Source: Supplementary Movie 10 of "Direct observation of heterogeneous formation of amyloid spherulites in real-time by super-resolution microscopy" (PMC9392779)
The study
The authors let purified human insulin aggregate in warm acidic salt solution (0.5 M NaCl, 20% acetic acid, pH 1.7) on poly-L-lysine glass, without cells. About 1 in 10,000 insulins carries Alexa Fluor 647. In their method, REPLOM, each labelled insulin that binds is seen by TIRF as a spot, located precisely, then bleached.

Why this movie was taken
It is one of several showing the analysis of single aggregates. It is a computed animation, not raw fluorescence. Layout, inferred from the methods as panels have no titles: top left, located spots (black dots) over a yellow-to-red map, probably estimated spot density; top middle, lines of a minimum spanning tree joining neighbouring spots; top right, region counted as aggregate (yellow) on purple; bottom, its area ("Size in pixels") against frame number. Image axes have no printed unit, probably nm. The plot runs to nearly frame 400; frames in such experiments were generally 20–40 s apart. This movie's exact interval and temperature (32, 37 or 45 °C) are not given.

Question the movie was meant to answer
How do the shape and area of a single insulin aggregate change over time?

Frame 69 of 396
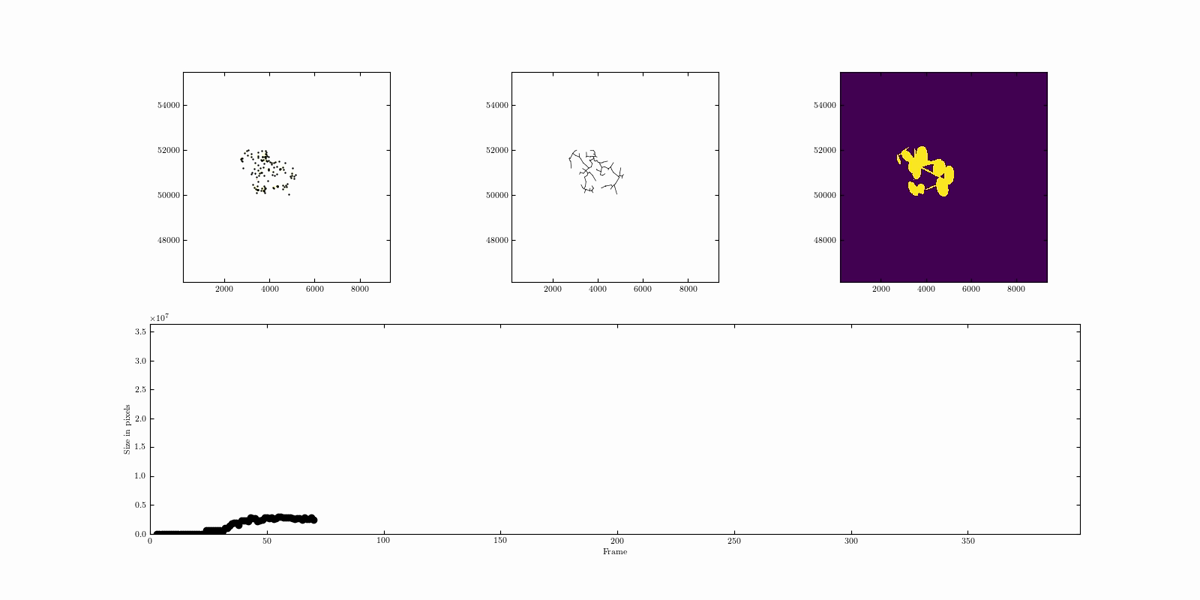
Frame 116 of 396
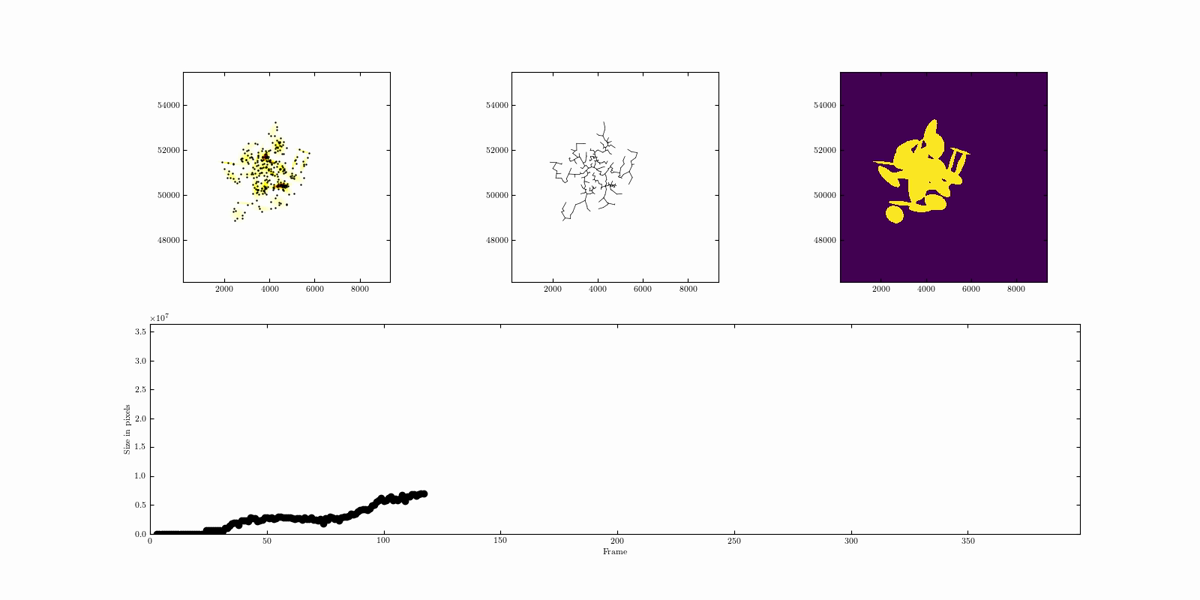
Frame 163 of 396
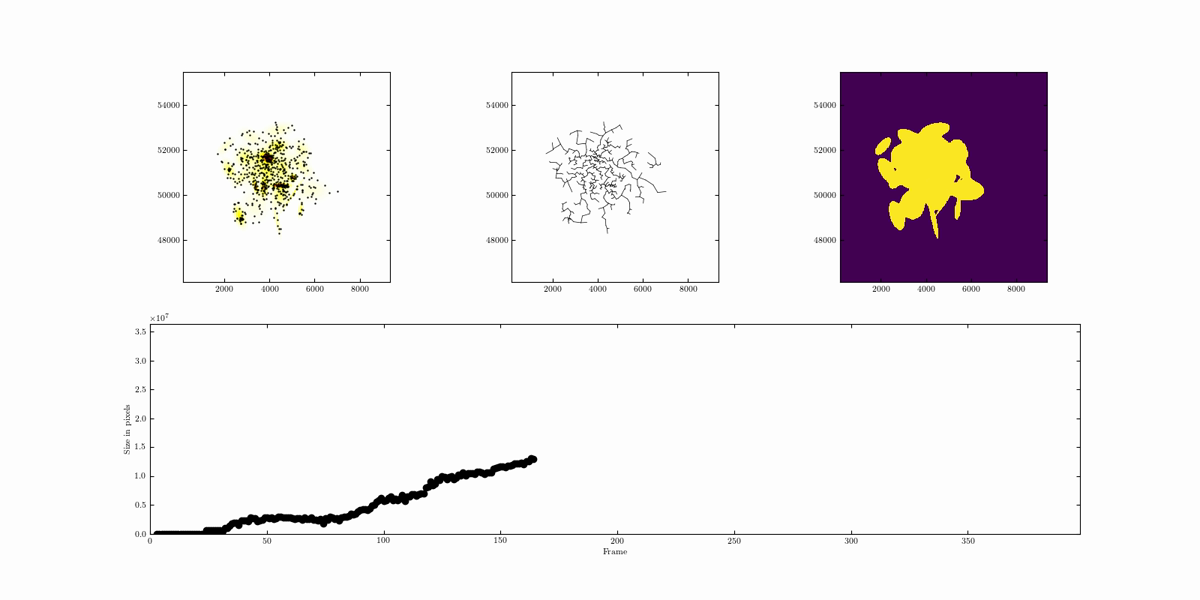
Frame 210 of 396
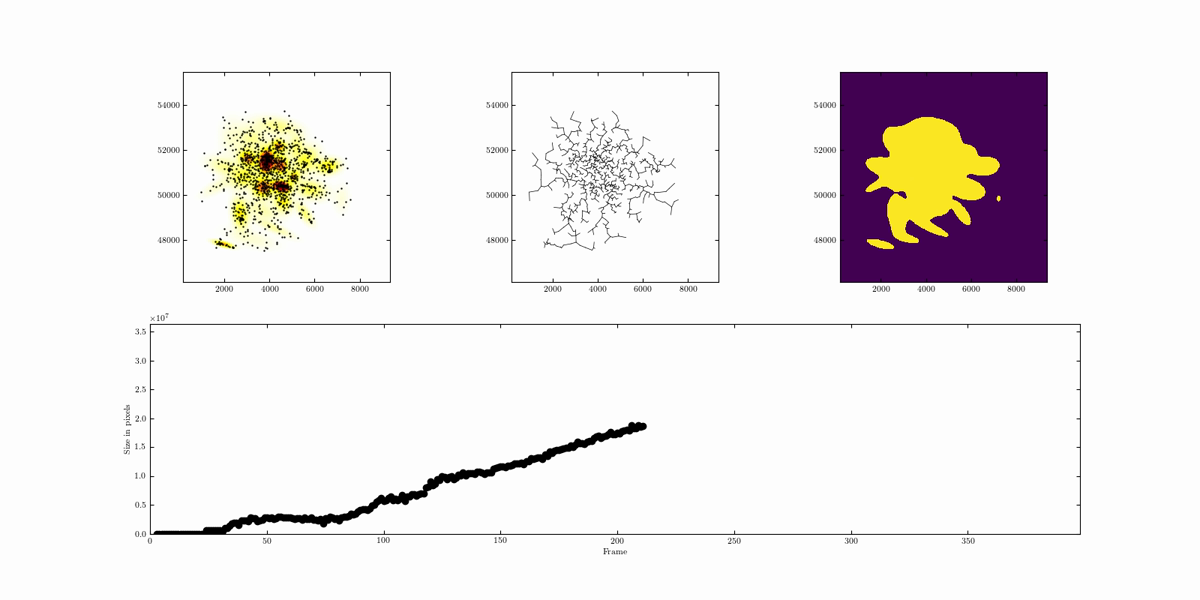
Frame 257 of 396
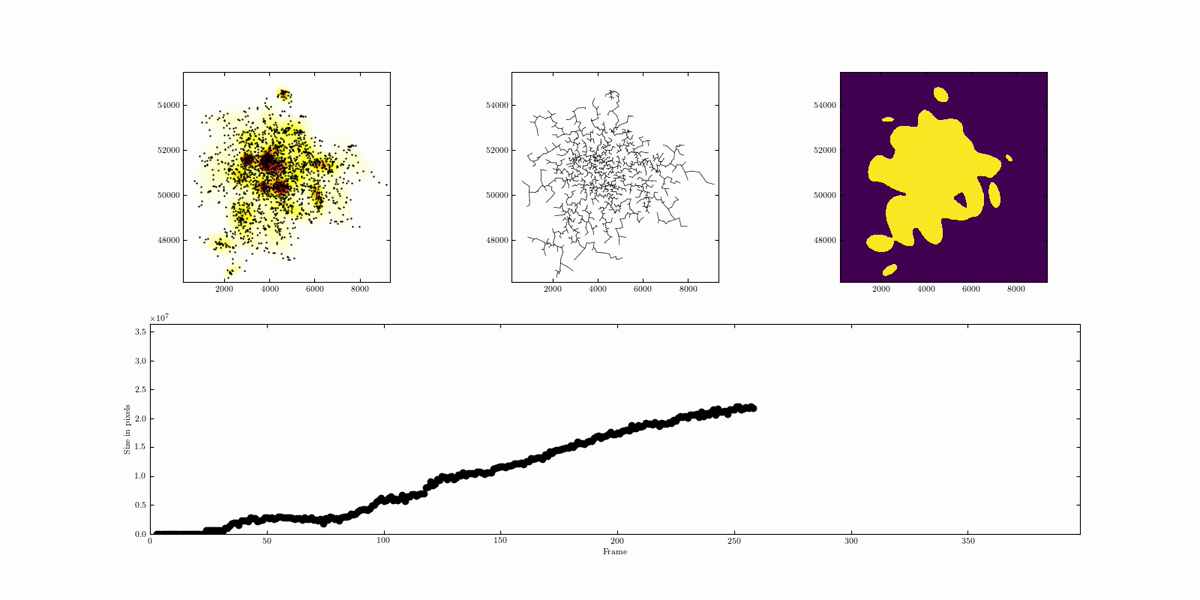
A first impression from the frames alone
Insulin binding scales with counted area, not edge length, with a change in mean density near frame 210. The approximate counts in my notes give about 95, 220, 420, 750, 1160, 1740, 2300 and 2840 labelled insulins at frames 69 to 396. Dividing each interval's gain by its mean area gives about 0.4-0.5 labelled insulins per µm² per frame from frame 116 to 304. The early plateau is similar, near 0.4; the restart, with area changing fast, is nearer 0.6. If only the rim bound insulin, the rate per area should fall as the body enlarges. Mean density stays near 30-40 per µm² until about frame 210, then about doubles to 80 by the end. This suggests that new sites arise throughout the body (branching, secondary nucleation, or growth in depth within the TIRF layer). Insulin sticking to fibril sides without extending them, or one dye being located repeatedly, would give a similar scaling. The counts are approximate and late spots overlap.

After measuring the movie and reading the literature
Insulin keeps landing throughout a growing aggregate
In six of six filmed insulin aggregates, labelled insulin kept appearing over the interior and not mainly at the spreading edge, so in this one the clump grew denser as it widened; the movies cannot show whether the interior insulin builds new fibrils or only sticks.

An amyloid spherulite spreads outward, and the simplest picture is that insulin adds at advancing tips. The first reader suspected insulin instead lands all over the body. What it does there cannot be tested in these movies: that needs label swap-out, height information or the raw localisation table.

Where it lands can be measured. I detected new spots by frame difference and corrected for overlap with injected spots. About 5,800 accumulate, twice the reader's estimate. After frame 69, spots per unit footprint stay at 0.42-0.49 per um2 per frame while the footprint grows about eightfold; the exponent against area is 1.01 (0.96-1.14), and 0.90-1.08 for five area definitions.

Simulated rim growth puts almost nothing deeper than 0.6 um; the real aggregate gains 0.46-0.59 there. The apparent shortage at the rim is partly artefact, since uniform simulation dips there too. The result holds in six of six aggregates: interior gain, no rim enrichment. Area scaling is less general: the interval excludes a compact-rim law in four of six, and Movies 4 and 7 leave it open.

Repeat location of one dye occurs, but merging repeats leaves the interior gain. Uniform landing on glass is unlikely, though that estimate is rough.

Density rises about 2.5-fold after frame 210. An upturn is real on both area definitions, but its best break is frame 185 or 270 depending on which is used, so frame 210 is not a marked event.

Some results limit the simplest reading. The first-covered core binds faster than later ground, and before frame 230 rate rises with age, so one fixed areal rate is not established. On the authors' ragged mask most events are near or beyond an edge. The aggregate imaged every 120 s gained 1.2-3 times more spots per frame than those imaged every 25 s, between predictions for momentary and permanent binding. Transient sticking, infilling, growth in depth, branching and surface nucleation all remain possible.

The paper partly contains this: dense core and lateral growth in text, a count curve steepening later than area in Supplementary Fig. 10, and later colours over older centres in Supplementary Figs 8 and 11d. I found no edge-versus-interior analysis. Binding along fibril sides, productive or not, is known for Abeta42 (PMC10288637). What is new is the measured profile in live spherulites: a new case of a known kind, mechanism unresolved.

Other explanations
1) Transient or non-productive sticking to existing fibrils (about 0.3 as dominant). For: Movie 5 (120 s interval, 45 C) gives 0.7-0.8 per um2 per frame late against 0.24-0.30 (Movie 4) and 0.46-0.60 (Movie 3) at 25 s: 1.2-3 fold, where irreversible accumulation predicts about 4.8 and momentary binding 1. Against: one aggregate at 120 s. Temperature is mixed: per second, isotropic rates do not rise from 32 to 37 to 45 C (0.015, 0.014, 0.012) but anisotropic ones do from 37 to 45 C (about 0.01-0.012 to 0.016-0.024); one aggregate each.
2) One dye located repeatedly. Real (lifetime 0.78 frame; short-lag excess) and inflates counts; merging leaves the interior gain. About 0.05 as sole cause.
3) Rim-only growth. Rejected for all six by location; by scaling alone rejected in 4 of 6.
4) Uniform adsorption to glass. Unlikely: spots joining later from over 400 nm away imply about 0.017 per um2 per frame before arrival against about 0.45 inside. This is a rough figure, as only spots in the final cluster are drawn; Supplementary Figs 8 and 9 show some spots on the surrounding glass, not counted.
5) Area-estimator effects. The mixture-model mask and my footprint disagree on absolute rate and on when density turns up; neither removes the scaling.

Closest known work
Nearest opened outside paper: PMC10288637 (opened at passages; Abeta42 dSTORM): labelled monomers accumulate along fibril sides, and also associate with non-catalysing fibrils without growth. Same: insulin-like binding on existing fibrils and the sticking rival. Differs: another protein, time-point snapshots of fibrils, no live spherulite. PMC9392779 (source, opened): same data, area growth, dense core, cumulative count for one aggregate; no analysis of where insulin lands relative to edge or age. PMC12079458 (opened at keyword passages; same method on insulin with betaine/proline): rates and coverage area; no interior/edge split in the passages returned. Abstract only: PMC12203585, PMC12923811 (secondary nucleation), PMC10100569 (transient amyloid binding on prion fibrils). Left as new: the measured edge-versus-interior profile and area scaling in live spherulites.

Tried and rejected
Single-frame black-pixel counting: undercounts by overlap. My first-draft statement that no density change exists: withdrawn after breakpoint fits. My first-draft statement that the rim is the poorest zone: narrowed, since uniform simulation also dips at the rim. A fixed rate independent of age: not held, because of the faster core. First rim control shared the data's footprint; replaced by simulations with rebuilt footprints. Longer-interval and temperature comparisons: inconclusive, one aggregate each.

